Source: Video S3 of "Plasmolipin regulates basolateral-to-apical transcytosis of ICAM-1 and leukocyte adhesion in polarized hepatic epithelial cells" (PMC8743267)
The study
The authors use HepG2 cells, a human hepatic line that polarizes spontaneously and forms bile canalicular-like structures (BCs, rounded apical lumens shared between cells), to study how the adhesion receptor ICAM-1 is distributed and trafficked, and whether the protein plasmolipin (PLLP) plays a part.

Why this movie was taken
It is the wild-type recording, paired with a separate movie of PLLP-knockout cells. Endogenous ICAM-1 exposed on the basolateral surface was labelled at 4 °C with an antibody and a fluorescent (Texas Red, per the methods) secondary fragment; cells were then imaged live at 37 °C. SiR-actin was added so that BCs could be seen. Left panel: red channel alone, taken to be labelled ICAM-1. Right panel: the same field merged with green, taken to be SiR-actin; the colours are inferred, not stated. Confocal time-lapse, one frame every 10 min, clock printed from 0 to 90 min. No scale bar is given.

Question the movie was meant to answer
Does the distribution of the antibody-labelled ICAM-1 change over 90 min at 37 °C, and if so where and when, relative to the actin-labelled structures?

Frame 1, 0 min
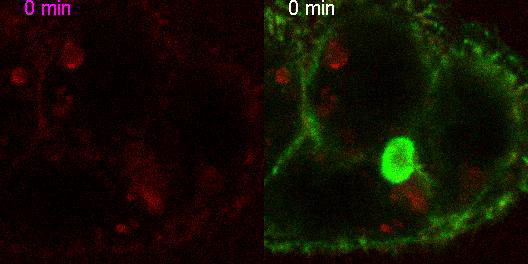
HepG2 cells are hepatocyte-like: neighbours enclose an apical lumen, the bile canaliculus (BC), while the rest of their surface is basolateral. In hepatic cells many apical membrane proteins arrive indirectly, delivered first to the basolateral surface, then endocytosed and carried by transcytosis through subapical endosomes to the canaliculus. ICAM-1, which binds leukocyte integrins, may follow this route. Because tight junctions should keep antibody out of the lumen, and cold blocks endocytosis, the labelled pool should begin basolaterally; warming lets the cells move it, and any label reaching the BC would have had to travel there.

Here several cells meet around one BC, marked by a dense SiR-actin ring, as expected of microvilli and the cortex beneath them. Thinner actin lines the cell-cell contacts, and the free edge is rough with small protrusions. ICAM-1 label is weak: a faint line follows one lateral contact, with a little along the outer edge, and none stands out at the BC. The brightest signal already lies in rounded bodies inside the cells, one cluster just beside the BC. These could be endosomes filled during early warming, but autofluorescent lysosomes or non-specific dye uptake would look similar, so only later change can show ICAM-1 traffic.

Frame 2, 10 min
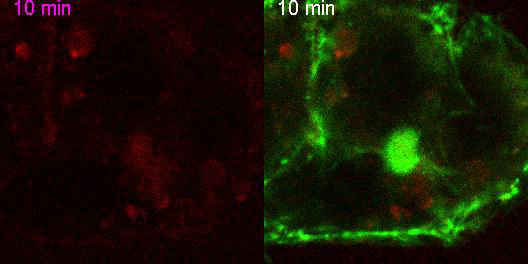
The cells have begun, faintly, to gather labelled ICAM-1 at the bile canaliculus after ten minutes of warmth: a diffuse patch now peaks over the BC at roughly twice the label of its immediate surroundings. Actin bleed-through alone is unlikely to explain it, because equally bright actin at the free edge carries much less signal. This is early but plausible for transcytosis, and since basolateral ICAM-1 in hepatic cells is known to be mobile and to move toward the BC (PMC11006420), the first carriers could already be arriving. The lateral contact keeps its faint line and the rounded bodies persist, while the cluster beside the BC looks more diffuse.

The actin has also changed. The beaded free edge now reads as a nearly continuous cortical band along much of its length, and the lateral contacts are brighter. The cells may be rebuilding cortical actin after the cold, and continued SiR-actin binding could add to it, but the whole field has shifted since the first frame and the focal plane has probably changed too. The same change could explain why the BC has lost its dim centre and gained a notch on one side, so actomyosin contraction need not be invoked.

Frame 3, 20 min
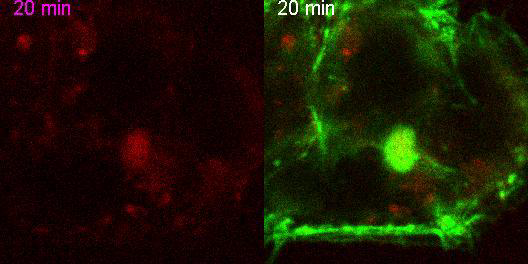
Labelled ICAM-1 is now clearly accumulating at the bile canaliculus: its signal has almost doubled in ten minutes and forms a compact oval matching the SiR-actin-rich BC, which takes on a mixed tint in the merge. Bleed-through from actin is an unlikely full explanation, since the bright actin band at the free edge carries only a trace of signal in the ICAM-1 channel, though the BC's near-saturated actin leaves some doubt.

With label initially confined to the basolateral surface, the simplest route is endocytosis followed by transcytosis. The haze beside the BC persists and could be a subapical endosomal pool feeding it, but no carrier is seen crossing. At this resolution, label in the apical membrane cannot be told from label in vesicles just beneath it.

The BC is still elongated and keeps its notch on the same side, so the indentation is not a passing flicker. A contact or a neighbouring cell pressing on the lumen, or a stable fold in its wall, could hold it there.

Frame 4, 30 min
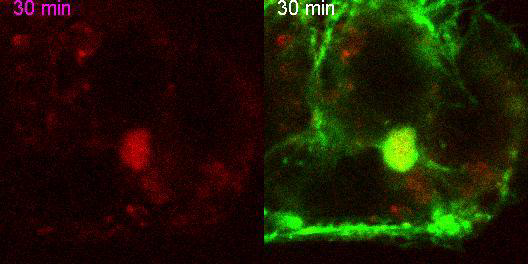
The cells keep adding labelled ICAM-1 to the bile canaliculus at about the same pace as in the previous ten minutes, and it is now clearly the brightest site of label. The merge shifts further toward ICAM-1. Bleed-through looks less likely still, as the thick actin band at the free edge again has almost no ICAM-1 counterpart, although saturation could hide a rise in BC actin. The BC keeps about the same area but is less elongated and its notch is shallower.

The label fills the oval rather than outlining it. Microvilli crowding a small lumen could do this, as could an optical section grazing the apical wall or antibody shed into the lumen. The haze beside the BC and a cluster of bodies in the neighbouring cell are somewhat brighter than before, and faint label now shows along the contact leading into the BC. The visible bodies are therefore taking up label rather than emptying as the BC fills, and much of its supply may come from faint, dispersed basolateral label.

The free-edge actin band now runs between rounded clumps at both ends, probably local cortical remodelling with no evident link to ICAM-1.

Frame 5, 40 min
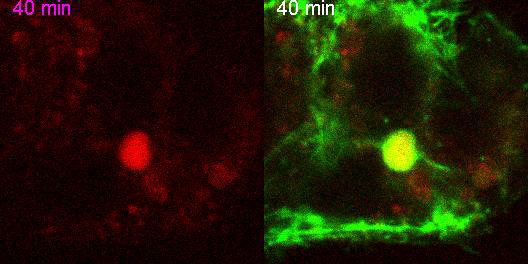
The cells are still concentrating labelled ICAM-1 at the bile canaliculus (BC), with no plateau: its signal rises again, by at least as much as in each earlier ten minutes, and the merge now reads as an even mixture where actin dominated at 30 min. Photobleaching would only lower the signal, so net delivery still exceeds any loss. The BC continues to round up, from a clear oval to an almost circular profile of the same area.

A thin SiR-actin fringe surrounds the ICAM-1-rich core. That weakly favours label inside the pericanalicular actin cortex, on microvilli or in the lumen, over vesicles just outside it, although actin saturation and blur could widen the fringe. The bodies are changing in different ways: a large round one beside the first-labelled lateral contact looks dimmer and more dispersed, while the cluster beside the BC and another in the neighbouring cell brighten. Label may be passing between endosomes, but a small focal change could contribute.

The clump at one end of the free-edge band has opened into a looped meshwork, and ruffle-like loops appear at a distant contact. This peripheral actin is remodelling without gathering ICAM-1, so strong enrichment remains specific to the BC.

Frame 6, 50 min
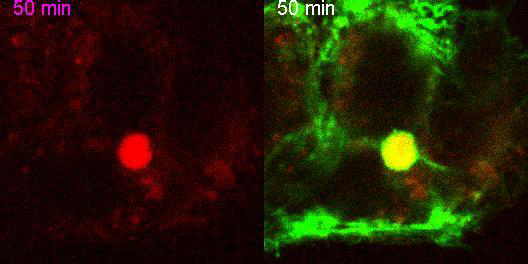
The cells still hold and probably keep adding labelled ICAM-1 at the bile canaliculus (BC): its signal is brighter and more even than at 40 min, and the merge shifts slightly further toward ICAM-1. About half of the BC's core is now at the detector ceiling, so from here a flat signal would not prove that delivery has stopped.

The BC has become a little rounder still without enlarging. Slight luminal pressure or relaxation of its actin cortex could do this, as could a small focal change. The thin SiR-actin fringe persists around the ICAM-1-rich core.

The large round body beside the first-labelled lateral contact keeps dimming, which supports some of these compartments giving up or dispersing their label, and finer spots now surround it. The cluster beside the BC does the opposite, condensing and brightening. The first lateral contact is losing its distinct line against the rising label around it, whereas the contact leading into the BC carries more ICAM-1 than at the start, so lateral label has not simply drained away.

At the free edge, the looped actin meshwork has condensed into a dense clump, without clear ICAM-1 enrichment. This clump has moved along the edge toward the one at the other end, shortening the band between them.

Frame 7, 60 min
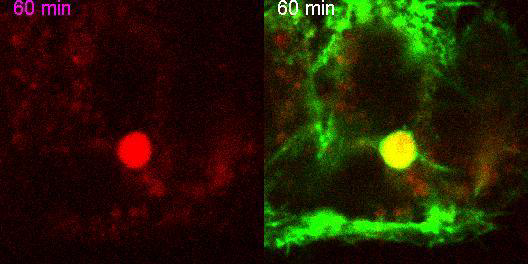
The cells retain labelled ICAM-1 at the bile canaliculus (BC), but whether they are still adding more can no longer be read: its signal is at or near the detector ceiling and its outline has hardly changed. Holding the label there for another ten minutes fits an apical pool that is kept, or removed no faster than it is supplied, rather than a brief stop before recycling. In other work ICAM-1 is highly stable once in hepatic BCs (PMC11006420).

In the merge, one side of the BC leans further toward ICAM-1. With ICAM-1 near saturation, this more likely means slightly less SiR-actin there, from local thinning of microvillar or cortical actin or a small focal change, than new ICAM-1 delivery.

Outside the BC, fine ICAM-1 spots are becoming more numerous in the neighbouring cells, and the contact leading into the BC is as strongly labelled as at any time so far. The first-labelled lateral contact no longer stands out from its surroundings. Label is thus appearing in dispersed endosome-like bodies while the BC stays full.

The free-edge actin band has thickened and frayed into fine protrusions, and still gathers no clear ICAM-1, so peripheral actin remodelling and apical enrichment remain separate.

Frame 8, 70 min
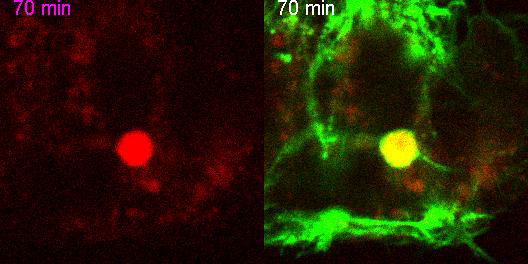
The cells keep labelled ICAM-1 concentrated at the bile canaliculus (BC) and show no sign of sending it back out. The saturated label looks marginally wider, but brighter signal spreading past the detector ceiling would do the same, so this is not firm evidence of BC dilation or further delivery.

The actin-poorer patch inside the BC persists, so it is probably more than a momentary fluctuation. It lies within the outline and is still bordered by SiR-actin, as a small lumen or a less microvillus-dense part of the wall would be. ICAM-1 signal there is still saturated, so its distribution within the BC cannot be resolved.

The cluster beside the BC has become a compact body brighter than at 60 min. It behaves like a compartment that collects label rather than a store being emptied into the BC.

At the free edge, the cells have reorganised the thick band into roughly parallel bundles strung between two dense actin clumps, with spikes extending outward. The clumps now stand about a third closer than at 20 min, when the band was longest. A shortening, thickening band suggests a cortex contracting under tension, probably through actomyosin, though myosin is not imaged. It still recruits no clear ICAM-1.

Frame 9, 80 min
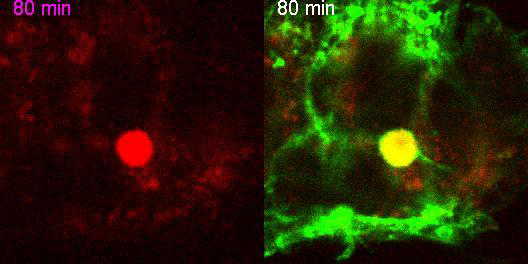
The cells still hold labelled ICAM-1 at the bile canaliculus (BC), whose area, saturated signal and SiR-actin border are essentially unchanged. The actin-poorer patch inside it persists for a third frame, so it is probably a stable feature of this BC, though a saturated ICAM-1 signal still hides whether the label is uneven there.

The cluster beside the BC remains a bright compact spot within some haze, and further spots are spread through the neighbouring cells, brighter on the whole than earlier. The cells are therefore holding a growing amount of label in endosome-like bodies as well as at the BC. Some may be on its way there, some may be recycling or bound for lysosomes, and the movie cannot tell these apart.

At the free edge, the separate actin bundles have merged into a more continuous, fuzzier band, and a curved protrusion now extends from beneath one clump. The parallel bundles were short-lived, but the two clumps have drawn closer again, so contraction of this edge probably continues. Ring-like actin loops remain prominent at the distant contact. None of this remodelling draws in clear ICAM-1, so the BC remains the only site of strong enrichment.

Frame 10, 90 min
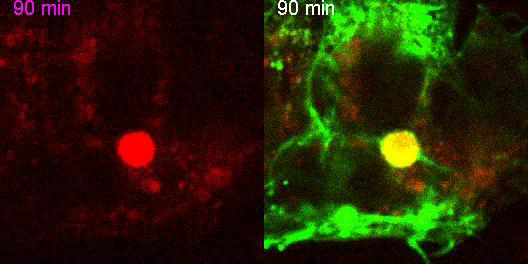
The cells end the recording with labelled ICAM-1 still concentrated at the bile canaliculus (BC), whose area and saturated signal are unchanged. The BC is again slightly elongated, now along the line of the contacts entering its two sides, roughly across its original long axis. The actin-poorer patch inside it is slightly broader but still bordered by SiR-actin, consistent with a small lumen or local thinning of apical actin.

The neighbouring cluster is a compact bright spot, and small ICAM-1 spots are more numerous in the surrounding cells than at any earlier time, so the visible bodies have gained label overall as the BC filled. At the free edge, the protrusion beneath one clump is gone and curved ones now extend beneath the other, without ICAM-1. The two clumps stand about half as far apart as at 20 min, as expected of a contracting edge.

Over 90 min, then, the label gathered at the BC: faint at 10 min, clear by 20 min, rising steadily to about 50 min, and retained thereafter, with later delivery hidden by saturation. Transcytosis is the likeliest route, but no carrier was followed, and this movie alone cannot test PLLP's role.

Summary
HepG2 cells enclose an apical lumen, the bile canaliculus (BC), between neighbours, and in hepatic cells many apical proteins reach it from the basolateral surface by transcytosis. Here ICAM-1 was labelled at the basolateral surface in the cold, then followed at 37 °C. At 0 min the label is weak: a faint line on a lateral contact, some signal at the outer edge, and brighter intracellular bodies of uncertain identity, with none standing out at the SiR-actin-rich BC. A faint patch gathers over the BC at 10 min. By 20 min the cells have clearly accumulated label there, and the signal climbs by roughly equal steps until about 50 min, when it nears the detector ceiling. It stays concentrated through 90 min with no visible loss. Meanwhile many intracellular bodies brighten and small ICAM-1 spots multiply. The BC goes from a notched oval to nearly circular by 50 to 60 min without enlarging, then lengthens slightly along the contacts entering it, and an actin-poorer patch appears inside it from about 60 min. The free-edge actin goes from a beaded rim to a thick band between two dense clumps that draw together, halving their spacing between 20 and 90 min. None of it gathers clear ICAM-1.

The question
Yes, the distribution changes: antibody-labelled ICAM-1 becomes concentrated at the actin-rich BC. Comparing 0 with 20 min shows the onset, 20 to 50 min the rise, and 50 to 90 min the retention. The movie answers where and when clearly for this one BC, within the 10 min sampling. It answers how only partly. Transcytosis is the likeliest route, and other work on hepatic cells describes basolateral ICAM-1 moving to the BC and a stable apical pool there (PMC11006420), but no carrier was followed crossing a cell, and label in the apical membrane cannot be separated from label in the lumen or just beneath the membrane. The first-labelled contact loses its distinct line, yet label rises in most other places too, so no source is seen to empty. Saturation hides later delivery. This movie alone says nothing about PLLP. In the paired knockout recording one BC also gains label, but ends only about as bright as the brighter label elsewhere in its field, whereas here the BC is about three times brighter than such label by 40 min. With one BC each and unknown display settings, that contrast is only suggestive.

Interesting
Label rises not only in the BC but in bodies, cytoplasm and even over the nuclei, while the medium stays constant and at first is slightly brighter than the cell interiors. A fixed labelled surface pool should be redistributed, not grow. Label from above or below the plane may be entering it, or leftover antibody or dye in the medium may keep being taken up. Confidence in the rise is good, in its cause low. Full z-stacks, unlabelled and secondary-only controls, and Rab11 and LAMP1 co-imaging would test this.

The BC becomes rounder, and one part of it loses SiR-actin relative to ICAM-1. This could mean luminal pressure, a relaxing cortex or local microvillus loss. In HepG2 cells ICAM-1 signals to the actomyosin around the BC and controls its size (PMC11006420), so antibody cross-linking of ICAM-1 might contribute. The patch persists (moderate confidence), but its cause is a guess. Unsaturated z-stacks, an ezrin marker and monovalent Fab labelling would help.

Free-edge actin thickens and its two clumps converge without ICAM-1, so dense actin alone does not retain it. The convergence suggests actomyosin contraction, but myosin was not imaged. Recovery from cold could drive it, or SiR-actin itself, since jasplakinolide-based probes stabilise filaments and can alter actin dynamics (PMC12684325). The separation and convergence are fairly sure, the cause is not; LifeAct cells without chilling, with and without blebbistatin, would test it.

